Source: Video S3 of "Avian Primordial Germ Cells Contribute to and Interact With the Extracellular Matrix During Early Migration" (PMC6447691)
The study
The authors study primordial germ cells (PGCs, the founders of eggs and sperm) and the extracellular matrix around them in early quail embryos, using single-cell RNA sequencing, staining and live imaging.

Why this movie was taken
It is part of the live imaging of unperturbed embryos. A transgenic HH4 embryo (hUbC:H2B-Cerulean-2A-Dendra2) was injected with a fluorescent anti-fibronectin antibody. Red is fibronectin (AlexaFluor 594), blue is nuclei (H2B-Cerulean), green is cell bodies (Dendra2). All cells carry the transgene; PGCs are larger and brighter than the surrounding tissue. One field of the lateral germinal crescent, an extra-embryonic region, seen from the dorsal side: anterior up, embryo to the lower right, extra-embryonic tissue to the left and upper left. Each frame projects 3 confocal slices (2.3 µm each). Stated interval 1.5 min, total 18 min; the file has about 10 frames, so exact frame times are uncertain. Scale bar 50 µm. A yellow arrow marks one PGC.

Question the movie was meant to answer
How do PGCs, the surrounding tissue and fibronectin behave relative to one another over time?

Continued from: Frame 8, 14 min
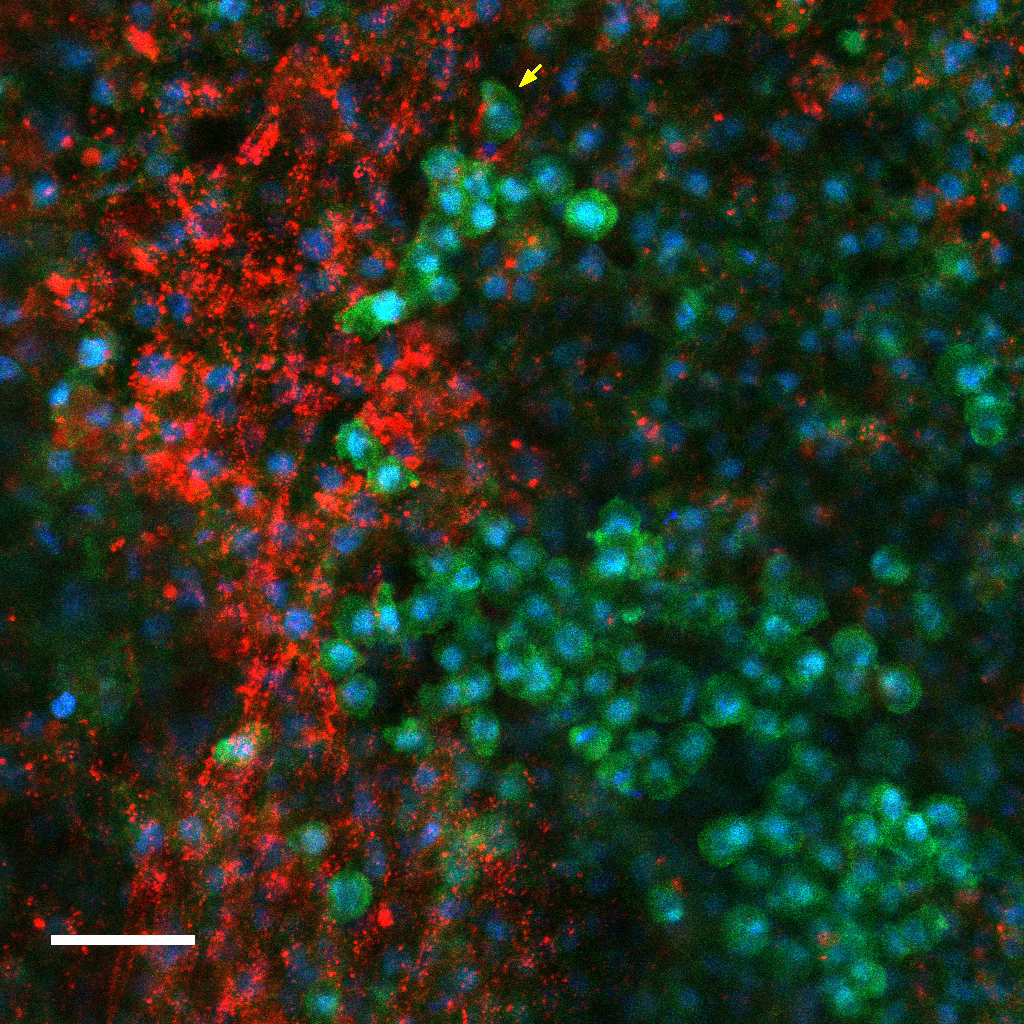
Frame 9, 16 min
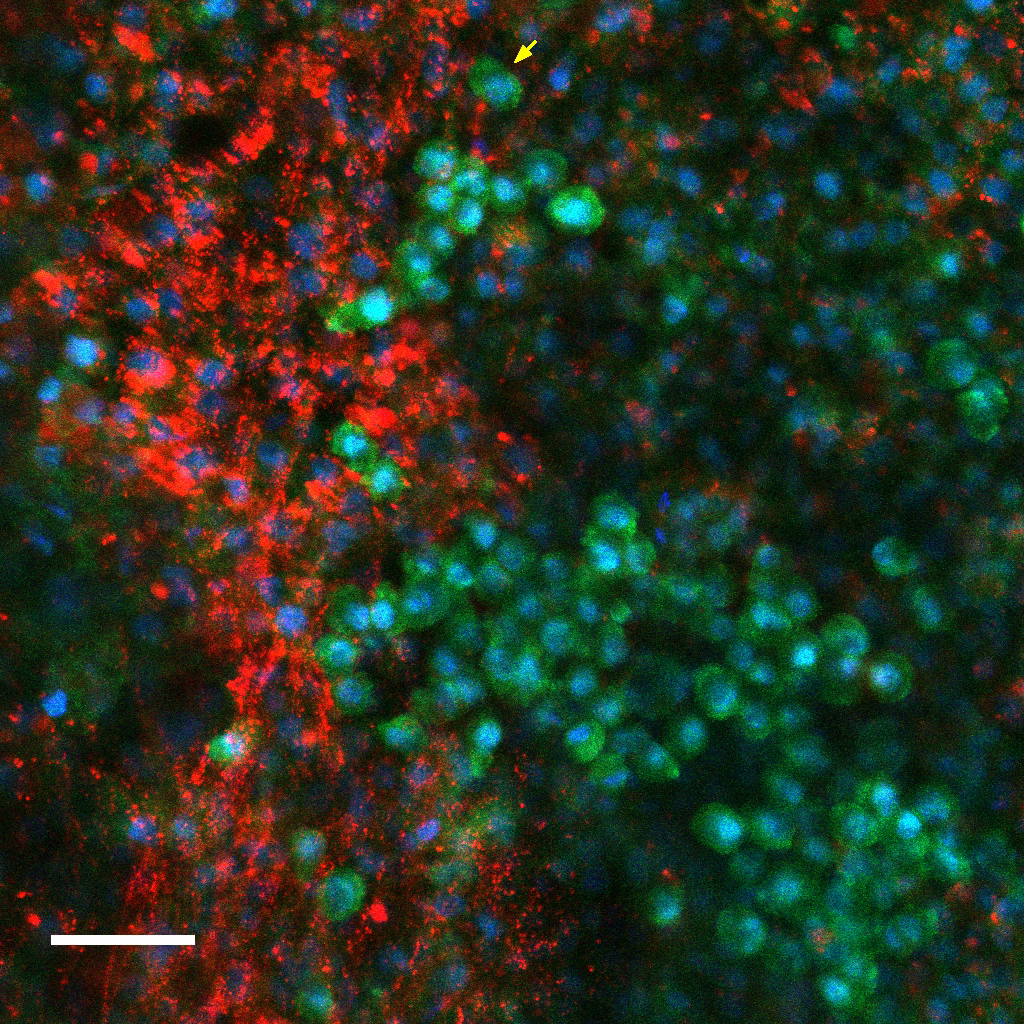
The arrowed PGC now makes the clearest independent move of the movie. It advances about 9 µm, almost straight anteriorly, while nearby somatic nuclei and the anterior cluster shift only about 2-5 µm, mostly outward. Its gap from the cluster widens by about 8 µm. Cytoplasm still lies ahead of its nucleus, now toward the antero-lateral side, so the leading bulge and the displacement belong together. This fits bleb-driven, actomyosin-powered migration as known in zebrafish PGCs [PMC8260996], although no actin or membrane marker tests that here. It slips out of the open anterior end of the two fibronectin strands that cupped it, and the strands stay behind near the cluster. They could have guided its exit, but none is seen leading it onward.

The lone rounded PGC moves about 5-6 µm and nearly stops gaining on its nearest cluster neighbour, supporting intermittent motility. The irregular pair becomes rounder and moves only 1-2 µm while nearby matrix moves about 4 µm or more, a hint that fibronectin can slide past them, though focus could contribute. The small matrix-edge PGC keeps a thinner lobe, but its tip advances no farther than its nucleus, so it is not invading the matrix.

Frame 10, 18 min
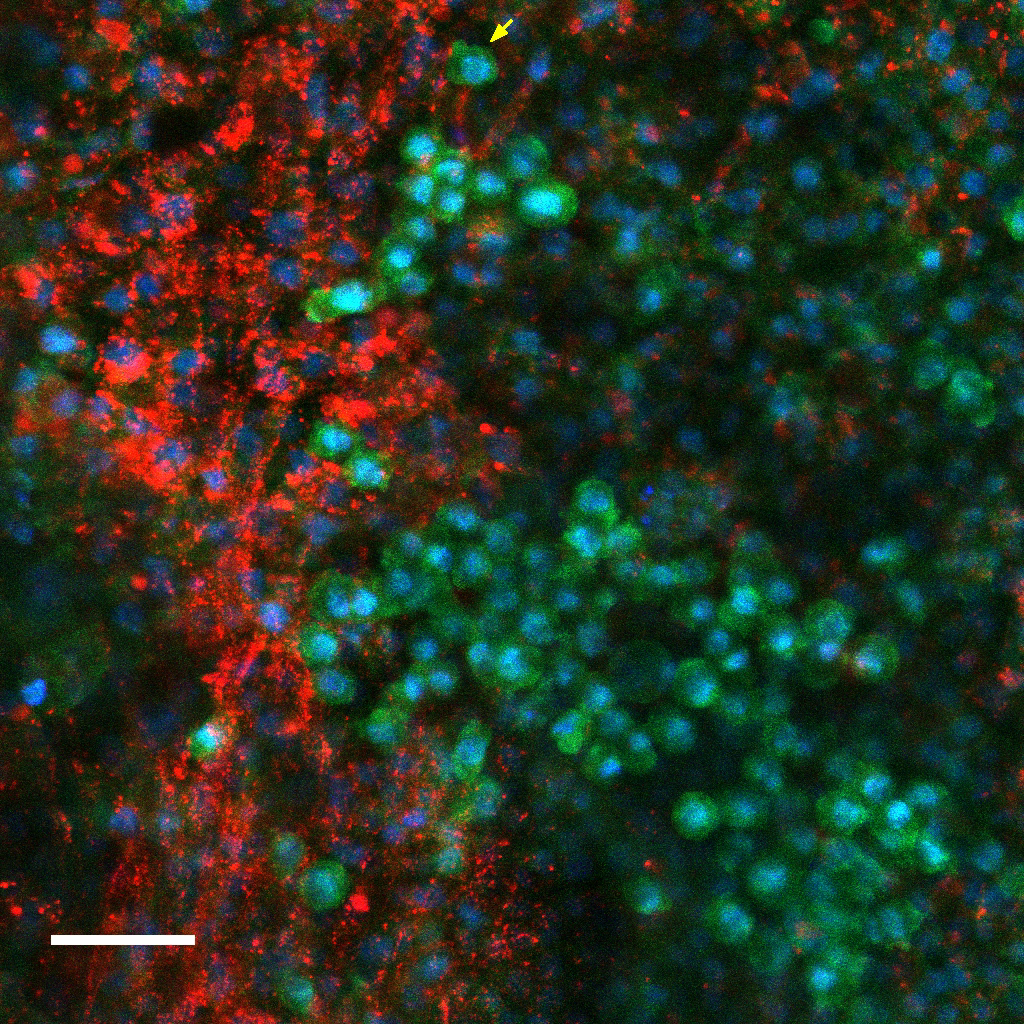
The whole tissue makes one of its larger shared steps here: somatic nuclei, most PGCs and fibronectin patches move about 7-9 µm outward and slightly anteriorly. The arrowed PGC covers about 10 µm but gains only about 3-4 µm on its neighbours. Its independent run has therefore slowed, although a small cytoplasmic lobe remains ahead of its nucleus. The two fibronectin strands that once cupped it keep their V shape behind it, still moving with the cluster, so the PGC has left this matrix rather than dragging it along.

The lone rounded PGC moves about 11 µm and closes on one cluster member by about 5 µm. The somatic nuclei around it move about 9 µm, so its own extra travel is only about 2 µm. Its lengthening along the path was already visible at 16 min, when it gained little, so elongation is not a reliable sign of a fast step.

The irregular pair moves about 6-7 µm while the adjoining matrix moves 8-9 µm, so fibronectin keeps sliding past it slightly. The small matrix-edge PGC's nucleus draws about 2 µm nearer its lobe tip without clear invasion. Overall, PGCs and matrix mostly share tissue flow, with brief independent movements by a few PGCs.

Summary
Tissue flow carries the primordial germ cells (PGCs), somatic cells and fibronectin outward through the germinal crescent, with an added anterior component after 6 min. In 18 min the fibronectin and most tracked PGC nuclei travel about 40 µm, while small somatic nuclei travel about 49 µm and so slide roughly 10 µm past the matrix. Blastoderm expansion could drive this flow, although whole-embryo drift would also add to it.

Individual PGCs deviate. The arrowed PGC sits in a V of two fibronectin strands at the tip of the anterior cluster until 12 min, then moves out through the open end. It advances about 17-20 µm relative to the strands by 18 min, with cytoplasm ahead of its nucleus, suggesting bleb-like motility.

The lone rounded PGC falls about 7 µm behind nearby somatic nuclei by 4 min, then makes this up, mainly in bursts at 8 and 12 min. It nears the cluster partly because the cluster itself lags.

The irregular pair changes shape repeatedly, and its adjoining fibronectin gains about 7-10 µm on it, mostly after 10 min. In the somatic tissue, two metaphase plates split at 8 min and their sister sets lie about 18 µm apart at 10 min.

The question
The movie answers partly. Most PGCs move with the fibronectin, so tissue flow accounts for most of their travel, and surrounding nuclei go the same way but somewhat farther. In other avian work, matrix likewise moves largely with gastrulating cells [PMC7511600]. The coupling is not rigid: the arrowed PGC leaves its fibronectin strands behind, the irregular pair lags its patch, and somatic nuclei outrun the matrix. The strands could have guided the arrowed PGC's exit, but no PGC clearly crawls along a fibre or invades the dense band. The movie cannot show whether PGCs need fibronectin, what drives the flow, or how much is embryo drift. Thin optical sections and a focus shift during the movie also limit tracking.

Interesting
1. Somatic nuclei slide past fibronectin while most PGCs keep closer to it. PGCs and matrix may lie in a layer under a faster epiblast. Confidence is moderate: many nuclei and matrix patches agree, but depth is unresolved. Deep, fast stacks tracking epiblast, hypoblast, matrix and PGCs separately would test this.

2. PGC movement seems intermittent. The arrowed PGC holds cytoplasm on its anterior side from 8 min without advancing, then leaves at 14-16 min, so a bulge alone is not enough. Actomyosin contraction, loss of adhesion or a shifting neighbour could release it; a dividing cell lies just ahead of it before it leaves. Confidence that it moves actively is moderate, lower for the lone PGC and for the trigger. Membrane and F-actin reporters, with myosin or ROCK inhibition and somatic flow subtracted, would test it.

3. Fibronectin looks finer and more punctate at 0 min and coarser, in clumps, by 14-18 min. Nuclei also lose fine texture and many small ones dim, so a deeper focus is the likelier cause, though tissue strain or antibody cross-linking could gather fibrils. Confidence in real clumping is low. Fab fragments or directly labelled fibronectin, imaged through depth, would distinguish these.

